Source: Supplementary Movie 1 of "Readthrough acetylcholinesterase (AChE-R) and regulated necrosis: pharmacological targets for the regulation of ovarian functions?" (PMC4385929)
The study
The authors examine the acetylcholine system of the primate ovary, including the splice variant AChE-R. They culture primary human granulosa cells, pooled from follicular aspirates of IVF patients, and add ARP, a synthetic 26-residue peptide matching the unique C-terminus of AChE-R, to test for effects that do not depend on the enzyme's activity. Controls are untreated cells, a scrambled peptide and heat-inactivated ARP.

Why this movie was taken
It belongs to the live-imaging comparison of treated and control cultures. It is a single greyscale transmitted-light view (phase contrast by appearance) with no fluorescent marker. The file has no descriptive caption and no label, clock or scale bar; it is most likely the ARP culture (50 ng/ml), but this is not certain. Per the methods, cells in glass-bottom dishes were filmed for 24 h after stimulation; about 146 distinct frames would fit one every 10 min, an interval not stated for this imaging.

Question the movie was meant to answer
How do the number, shape and behaviour of the cells compare over the recording, and when does any change appear?

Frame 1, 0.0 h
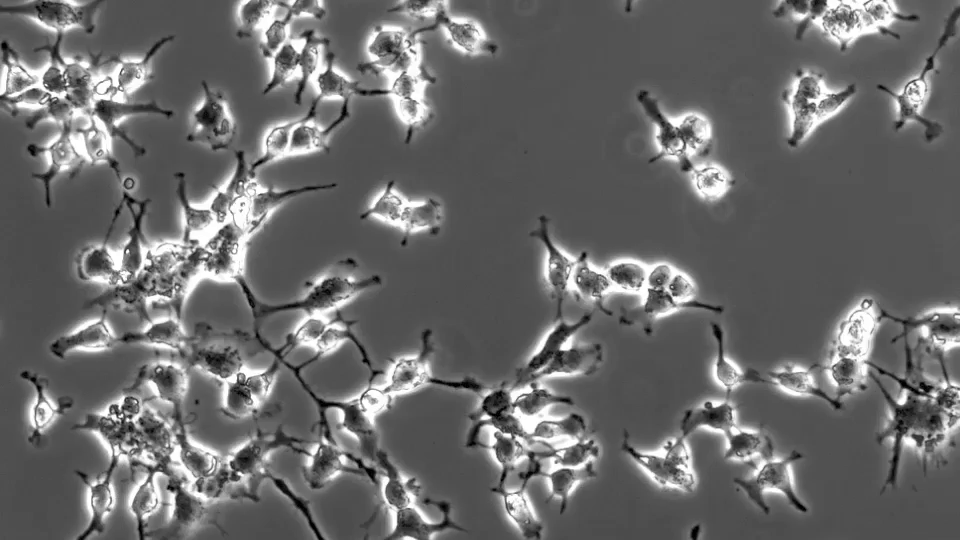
These are human granulosa cells, the steroid-making cells that surround and nourish the oocyte. Because they come from IVF follicles already exposed to an ovulatory trigger, they are luteinizing: leaving the cell cycle, enlarging, storing lipid and turning to progesterone production. In other work, these cells make acetylcholine and also AChE, the enzyme that degrades it. The experiment asks whether the C-terminal tail of the AChE-R variant can act on the cells as a signal in its own right, since ARP lacks the catalytic domain.

At the start, most cells are attached and form a sparse network. They gather in clusters and send out tapering, branched processes, some of which reach neighbours and link separate groups, as they do across the cell-free spaces in the close-up. Such shapes need adhesion and a working cytoskeleton, so most of these cells are probably alive. Dark granules crowd many cell bodies, plausibly lipid droplets and other organelles, though phase contrast cannot identify them.

The culture is not uniformly healthy. A few cells are round and highly refractile, and some clusters carry vesicle-like blebs and debris, so some cells may already be stressed or dying. Division is a less likely reason for rounding in luteinizing cells. Later losses must be judged against this baseline.

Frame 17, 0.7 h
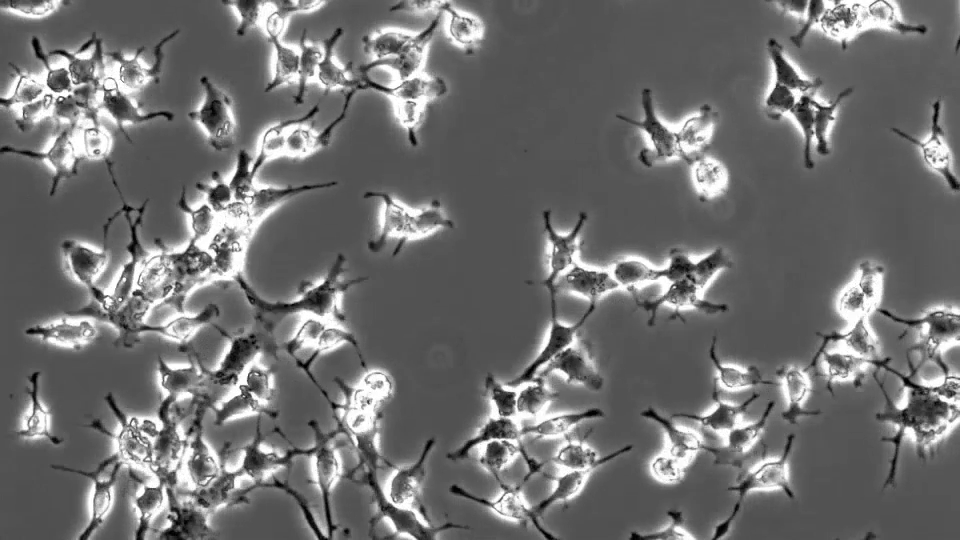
The granulosa cells are remodelling quickly, and so far spreading and contraction occur side by side without an obvious loss of cells. In the isolated group near the upper right, compact cells flatten and push out long arms within the first 0.2 h. The rounded cells at the end of the central chain spread more slowly. Such protrusion needs active actin assembly and new adhesions, so these cells are probably alive and motile.

Other cells pull in. One cell on the edge of the lower-left meshwork, at first linked by a long process to the lower central cluster, loses that link by 0.2 h and is a refractile ball by 0.3 h. It stays round, with vesicle-like structures, at 0.7 h, and the cells just behind it round up as well. Actomyosin contraction with loss of adhesion is the likely mechanism, and early death is possible. But the small isolated pair near the centre also rounds up and then re-spreads by 0.7 h, so rounding alone does not mean death here. Without the control film, none of this can be assigned to ARP.

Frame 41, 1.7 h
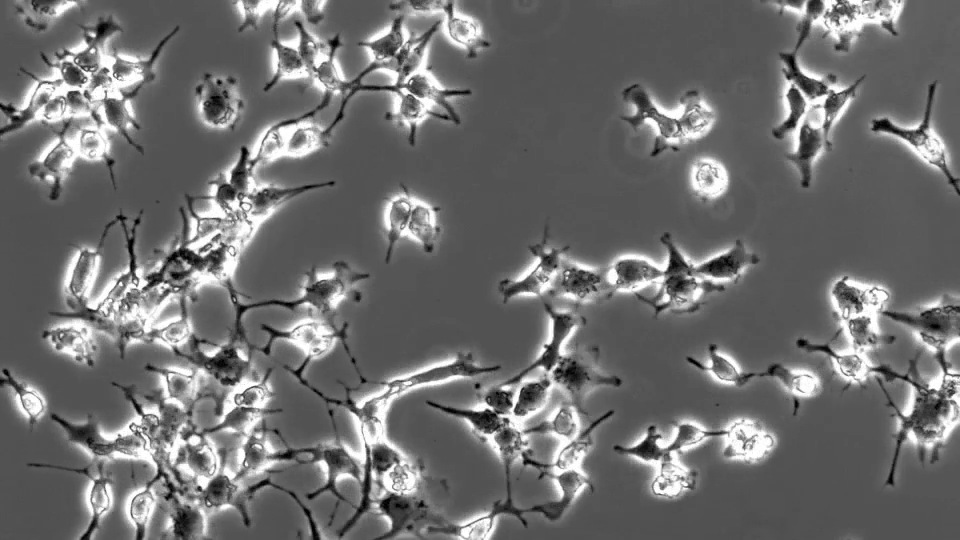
The granulosa cells are still remodelling in both directions, but blebbing is now clearer, perhaps marking the first cells to fail. Some rounded cells recover: the cell at the edge of the lower-left meshwork that had lost its link and become a refractile ball starts to extend by 1.0 h, and by 1.3 h it is a long, thin cell reaching back toward the lower central cluster. That requires renewed adhesion and cytoskeletal extension, so compact, bright cells with vesicle-like contents can still be viable. The isolated central pair contracts again by 1.3 h, then partly extends.

Other cells look worse. Lower-right cells that were spread become refractile and blebbed between about 1.2 and 1.5 h, and the lone cell beside the upper-left cluster is rounded with surface blebs by 1.7 h. Cortical contraction pushing membrane off the actin cortex would explain this. It fits early apoptosis or another death pathway, but blebbing can be reversible. No cell is clearly lost yet, and most remain attached.

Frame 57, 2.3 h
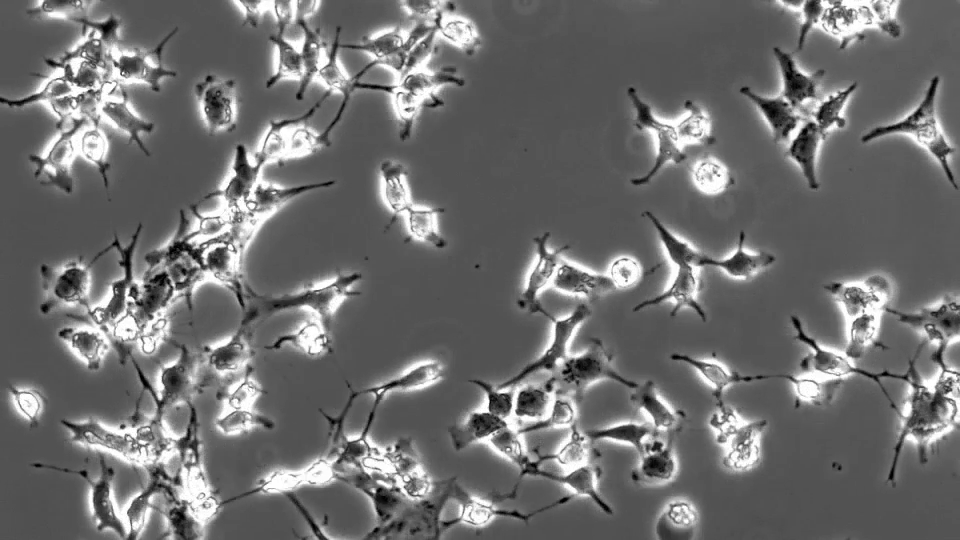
The granulosa cells are now pulling their network apart and into tighter groups, the clearest architectural change so far. In the lower-left meshwork, bridging processes persist until about 2.1 h, then several thin out or vanish by 2.3 h, leaving a wide cell-free gap, while cells along its lower edge draw into a taut, refractile strand. Actomyosin tension exceeding the hold of weak adhesions would explain this; loss of adhesion in stressed cells is an alternative. One cell beside the gap loses its long processes and blebs, while its neighbour stays anchored and elongates.

The central chain also splits by 2.2 h: its middle cell rounds up as the cells beyond it extend and move off. A rounded, vesicle-covered cell at lower right, one of those already blebbed at 1.5 h, loses its neighbours, shifts downward and carries a large, smooth, phase-dark blister by 2.2 h. This is the first such swelling, and it suggests fluid entering beneath membrane that has left the cortex, so this cell may be failing.

Others remain vigorous: the upper-right group spreads broadly, and the central pair stretches into a tandem. There is still no clear wave of death.

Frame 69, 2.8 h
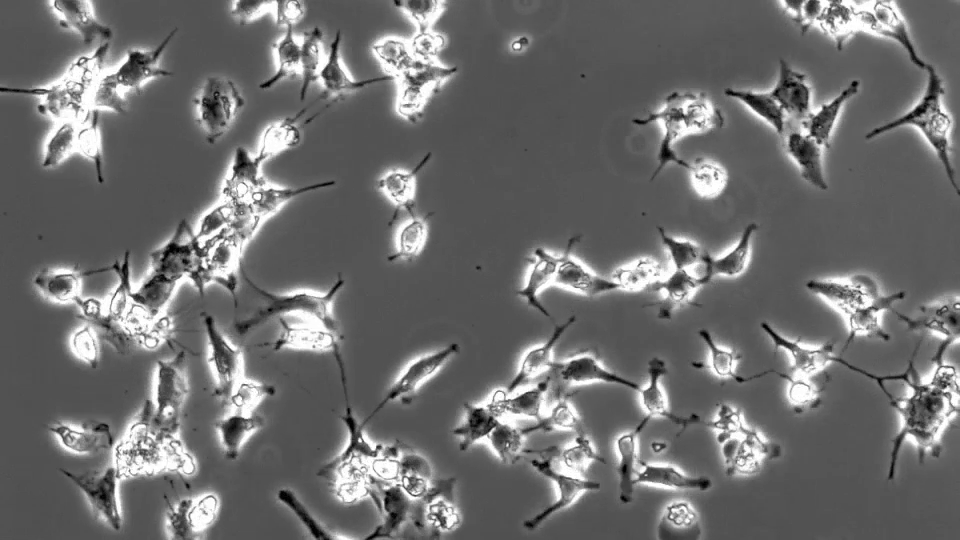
The granulosa-cell network is breaking under its own contraction, while cells elsewhere form new contacts. The taut strand joining the two lower clusters gives way by 2.5 h, and its right end collapses into the neighbouring cluster as a blebbed mass. That recoil supports the tension explanation, though weakened adhesion could have let it go. By 2.7 h the lower-left cells have lost their long link to the cluster above and drawn into a compact, heavily blebbed clump. Fine threads beside the upper cluster are probably retraction fibres, left where membrane stays anchored as cells pull back.

Blebbing over whole groups makes early death more plausible here, but spread cells persist alongside, and no clear lysis or mass detachment is seen.

Other cells still protrude and adhere. A long process bridges the gap to the lower central cluster, the rounded cell of the central row spreads unevenly and joins the trio beside it, and a cell from the top-right cluster reaches the star-shaped cell by 2.8 h.

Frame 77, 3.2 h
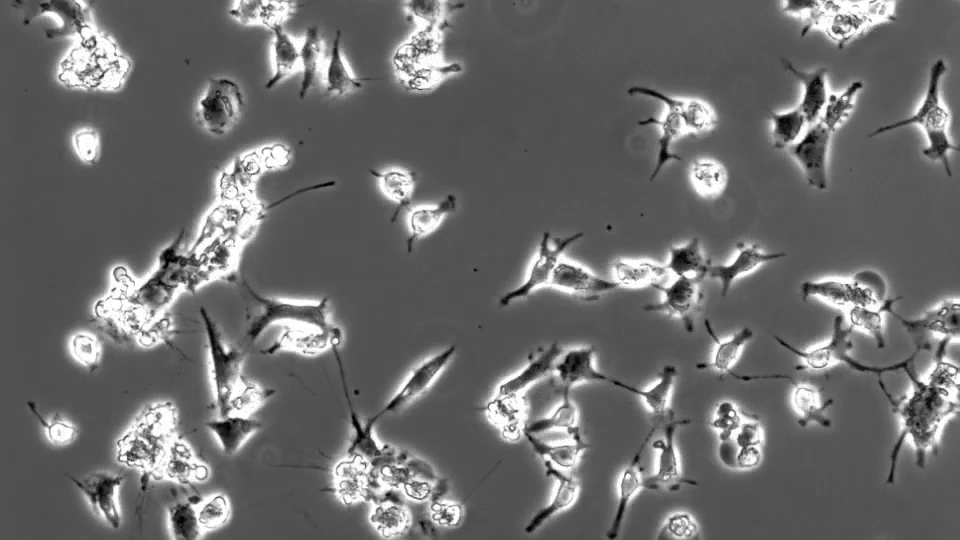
Collapse of granulosa-cell groups is now spreading, making the first wave of probable death more convincing. The spread, branched upper-left cluster withdraws its arms by 3.0 h and becomes a heavily blebbed mass, leaving one rounded cell behind; the cluster beside the upper trio has collapsed in the same way. The diagonal chain fails in stages: its lower-left end blebs by 3.0 h, then its upper end rounds up and breaks into a row of blebs by 3.2 h. Whole-cell contraction with loss of adhesion fits this. Loss of neighbours' anchorage may help collapse propagate, but shared exposure to a death stimulus is also possible.

Large, smooth blisters now also appear on a lower-right group and on a cell in the right-hand cluster, suggesting membrane detaching from the cortex and fluid entering. That could be a swelling, necrosis-like death, but blisters alone cannot separate it from apoptosis.

Spindle-shaped cells at lower centre, the upper trio and the upper-right foursome keep their shape, so the loss is still patchy. The top-right contact made by 2.8 h has broken.

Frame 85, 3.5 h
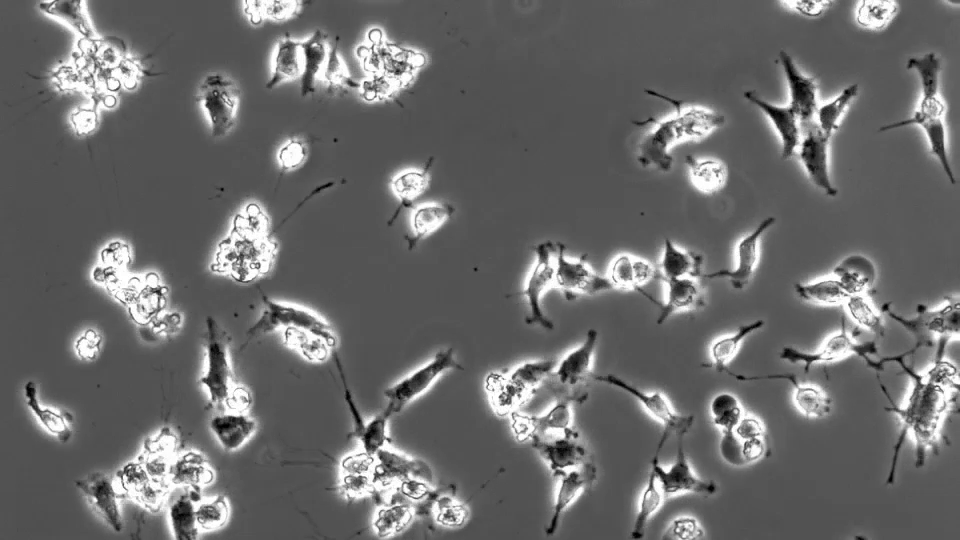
Death-like collapse is advancing through the left-hand granulosa-cell groups. The diagonal chain shortens by 3.3 h, leaving a lone refractile cell near its former upper end that has probably broken off, then thins to a narrow neck and parts by 3.5 h into two heavily blebbed masses. Cortical contraction pulling against failing cell-cell and substrate adhesions would explain this sequence. The chain's one long process is left as a thin thread with an anchored tip, a remnant rather than a growing arm. The collapsed cluster beside the upper trio bulges further with rounded blebs, and fine, probably retraction, fibres surround the upper-left cluster.

Apoptotic blebbing is plausible, but the smooth right-hand blister has enlarged, so swelling-type death remains possible.

Other cells still control their shape: the upper-right foursome broadens into a star, and a rounded lower-left cell elongates. Loss therefore remains group by group, not culture-wide.

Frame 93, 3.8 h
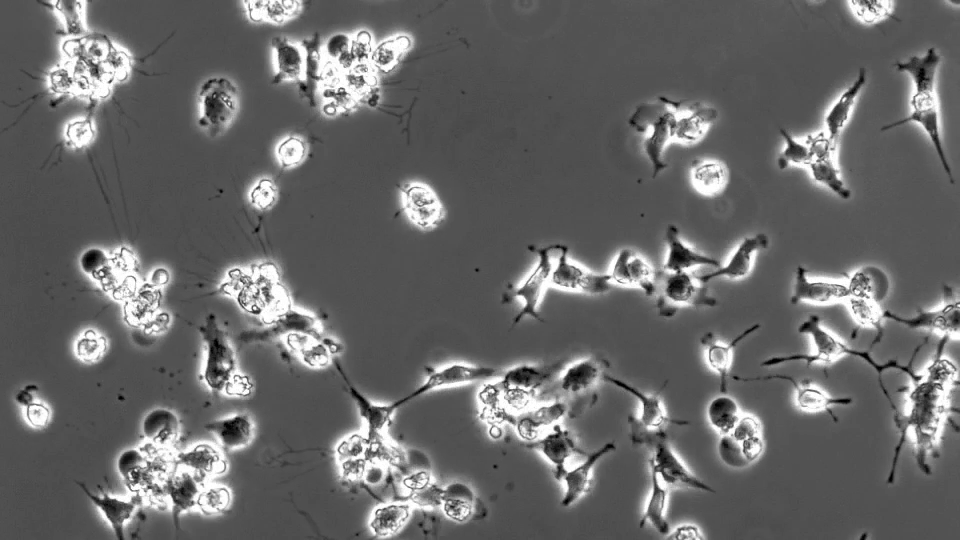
Collapse and swelling are now overlapping in the granulosa cells, which strengthens the case for death with membrane failure. Smooth, phase-dark blisters appear by 3.7 h on the lower-left cluster, the diagonal remnant and the lower central cluster, and by 3.8 h on the mass beside the upper trio. Fluid entering detached membrane would explain them; primary necrosis or apoptosis progressing to secondary necrosis both fit. No whole-cell lysis is clear.

Contraction also reaches cells I had counted as healthy. The upper-right star narrows by 3.7 h, then loses another arm and becomes refractile at its centre; the central pair draws into one compact body; and the recently elongated lower-left cell rounds up again. One of the upper trio joins the collapsed mass, leaving fibres behind.

Protrusion persists: the spindle cell above the lower central cluster stretches to bridge the gap to its neighbouring cluster by 3.8 h, and the central row's outer cell draws back against its neighbours. Survival remains uneven.

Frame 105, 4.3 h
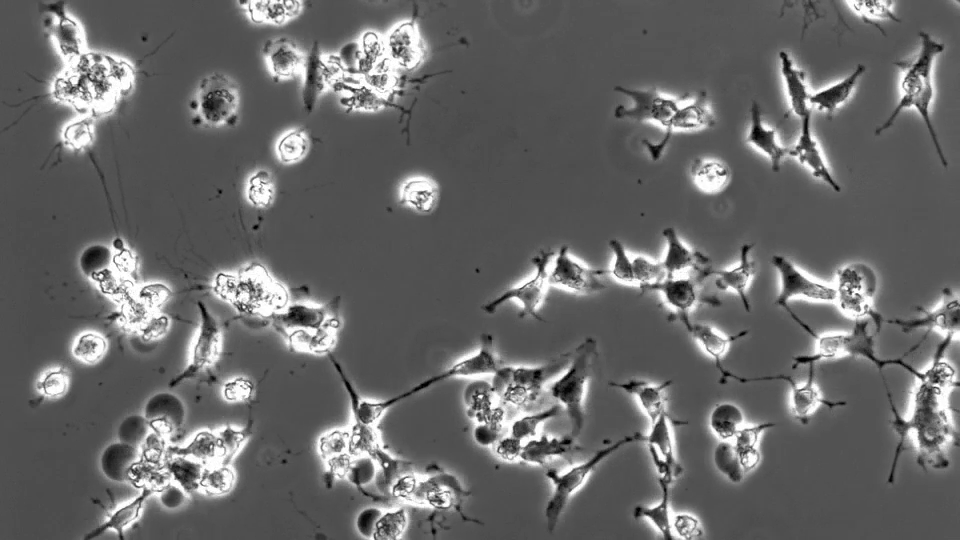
Swelling and recovery are diverging among the granulosa cells. In the lower-left cluster, the smooth blisters enlarge and a third stands out by 4.3 h, as expected if fluid keeps entering membrane detached from the cortex. This favours failing volume control and swelling-type death there, though secondary necrosis after apoptosis remains possible and no lysis is clear.

Blisters are not a certain endpoint, however: one on the lower central cluster is gone by 4.0 h, by resorption or rupture, and cells there put out short processes by 4.3 h.

The upper-right star re-extends by 4.2 h, then its cells begin separating into spindles, so its earlier contraction was reversible rather than the onset of death. Cells of the larger central cluster also spread, and one reaches the neighbouring column as the older thin link above it is lost. A lone lower-left cell briefly touches a rounded neighbour by 4.2 h, then withdraws. Renewed adhesion and actin-driven protrusion probably sustain these survivors, while the central pair stays compact.

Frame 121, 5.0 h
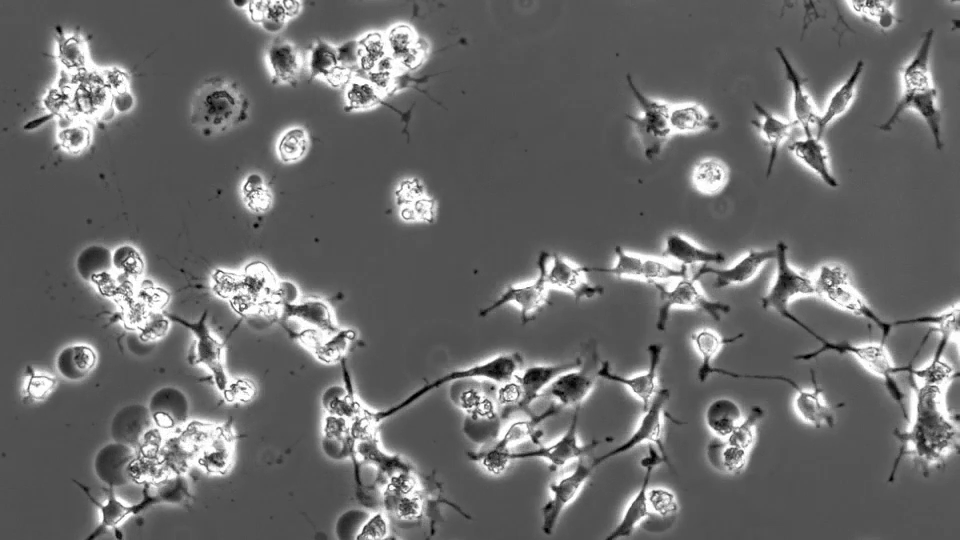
The granulosa cells are splitting further into cells that fail and cells that keep remodelling. The central pair, compact since 3.8 h, begins breaking into refractile lobes by 4.5 h and is a knot of them by 5.0 h, resembling apoptotic fragmentation, though without a marker this stays provisional. Swelling also recruits new cells: a lone lower-left cell gains a smooth blister by 4.5 h, and the upper-left cluster, having lost its long thread, shows a small one by 5.0 h. The spindle cell beside the upper trio rounds up late.

Survivors cycle between contraction and protrusion. The upper-right foursome shortens sharply by 4.7 h, then re-extends into a star by 4.9 h, so its actomyosin and adhesions still respond. The larger central cluster loosens into a branched network, and the central row's outer cell touches its neighbour, withdraws and reconnects.

One earlier reading weakens: the right-hand blister disappears by 5.0 h as its cell elongates, so that swelling was probably reversible, although rupture is possible.

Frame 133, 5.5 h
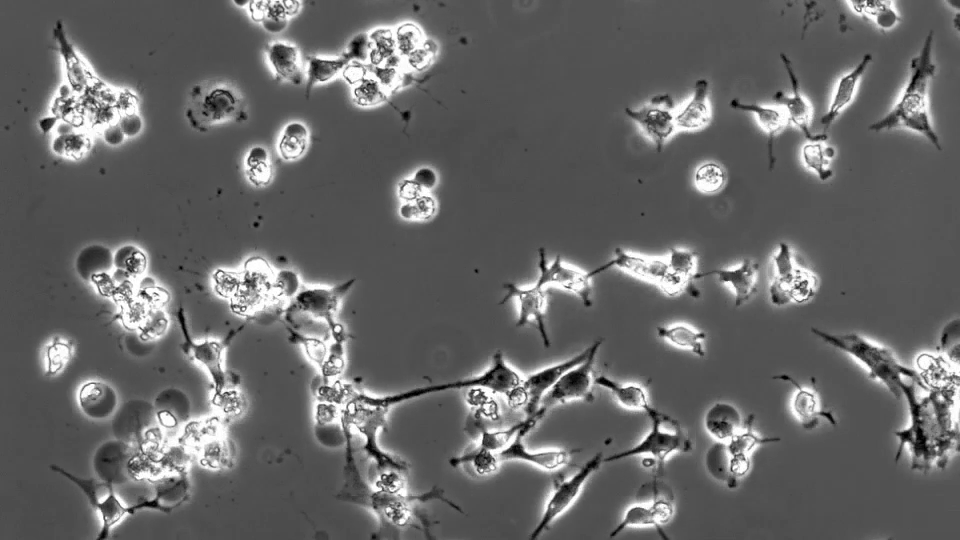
The granulosa cells on the right are now being drawn into the collapse, abruptly. Two neighbours bridging the central row and the right-hand cluster are still spread at 5.1 h, but by 5.2 h they contract into a heavily blebbed mass with a faint blister. Only a thin thread links them to the cluster, and it is gone by 5.3 h. Fast actomyosin contraction tearing weakened adhesions fits this better than slow detachment. The blebbing then subsides and one cell keeps an arm, so death is not yet certain.

The upper-right star, previously resilient, loosens by 5.5 h as its lower cell rounds and blebs. The central pair now bears smooth blisters, as expected if apoptotic-looking fragments lose volume control, though primary necrosis remains possible.

On the upper-left cluster, the spindle cell that has been sitting on its upper edge lengthens its arm again from 5.3 h, while the blebbed cells below it gain blisters. A viable cell and failing ones therefore share one group, and the arm says nothing about recovery of the collapsed cells. The larger central cluster also keeps stretching and reconnecting.

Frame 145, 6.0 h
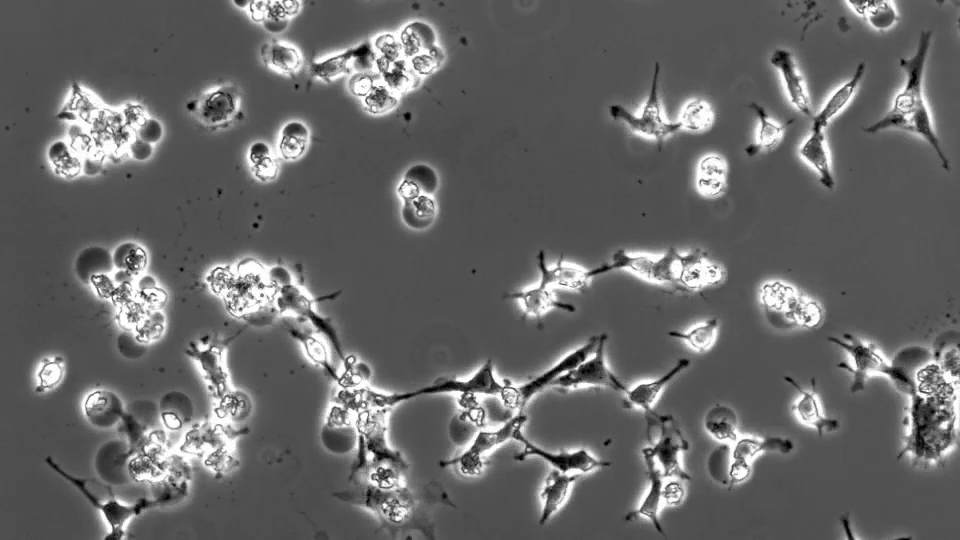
The granulosa cells resolve two open cases in opposite directions. The right-hand pair that collapsed at 5.2 h does not recover: it gains a smooth blister by 5.7 h, loses its arm, and by 5.8 h is two rounded, heavily blebbed bodies, so death is now more likely. The central row's outer cell reaches it briefly, then pulls back and is compact against its own row by 6.0 h. The central pair's blisters enlarge further, as expected if its volume control is failing.

By contrast, the upper-right star's blebbed lower cell re-extends by 5.7 h, so that blebbing was reversible, though a neighbour leaves the group and contracts. The upper-left cluster's long arm is gone by 6.0 h, weakening that sign of survival.

The lone round cell below the upper-right pair becomes two nearly equal lobes by 5.8 h. This resembles cytokinesis, unexpected in luteinizing cells; apoptotic fragmentation is the alternative, and daughters re-spreading would favour division.

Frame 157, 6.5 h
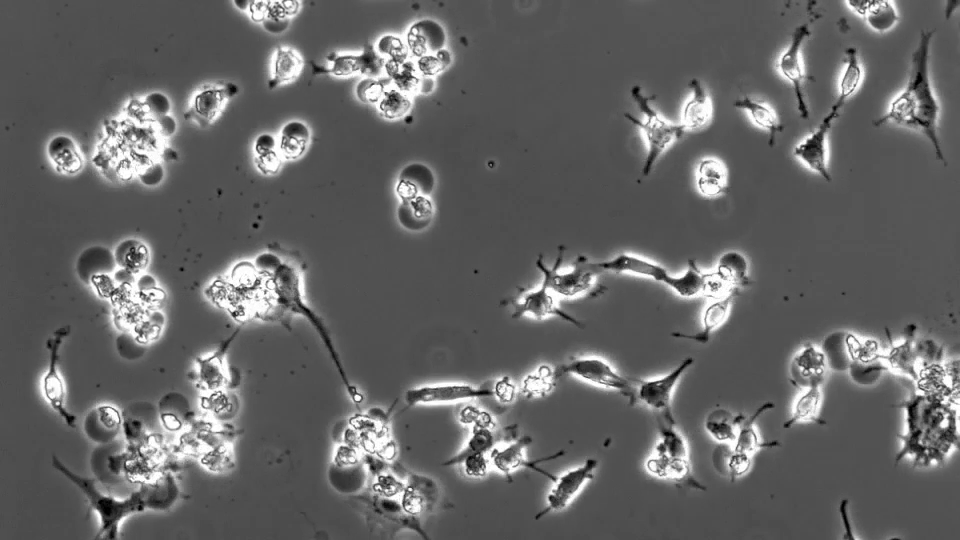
The granulosa cells are losing the larger central network, one of their last well-spread groups. Its branched chain is still continuous at 6.2 h, but links part by 6.3 h, and by 6.5 h blebbed bodies sit between isolated spindles while cells at its lower right contract into a refractile clump. The spindle that tied it to the lower central cluster also lets go by 6.5 h. Contraction against weakening adhesions remains the likeliest cause. The lower central cluster keeps only its link to the blistered mass above, now one long, thin process.

The collapsed right-hand pair separates, and by 6.3 h one body is a smooth sphere around shrunken, dark contents, supporting death with failing volume control. Both bodies end up against active neighbours, perhaps pulled there. A similar blister reaches the central row's end by 6.3 h, just as a motile cell attaches.

Rounding is still reversible: the upper-right pair's round cell puts out a short arm by 6.5 h, and a lower-left one becomes a long spindle between 6.4 and 6.5 h. The two-lobed cell has not re-spread, so division gains no support.

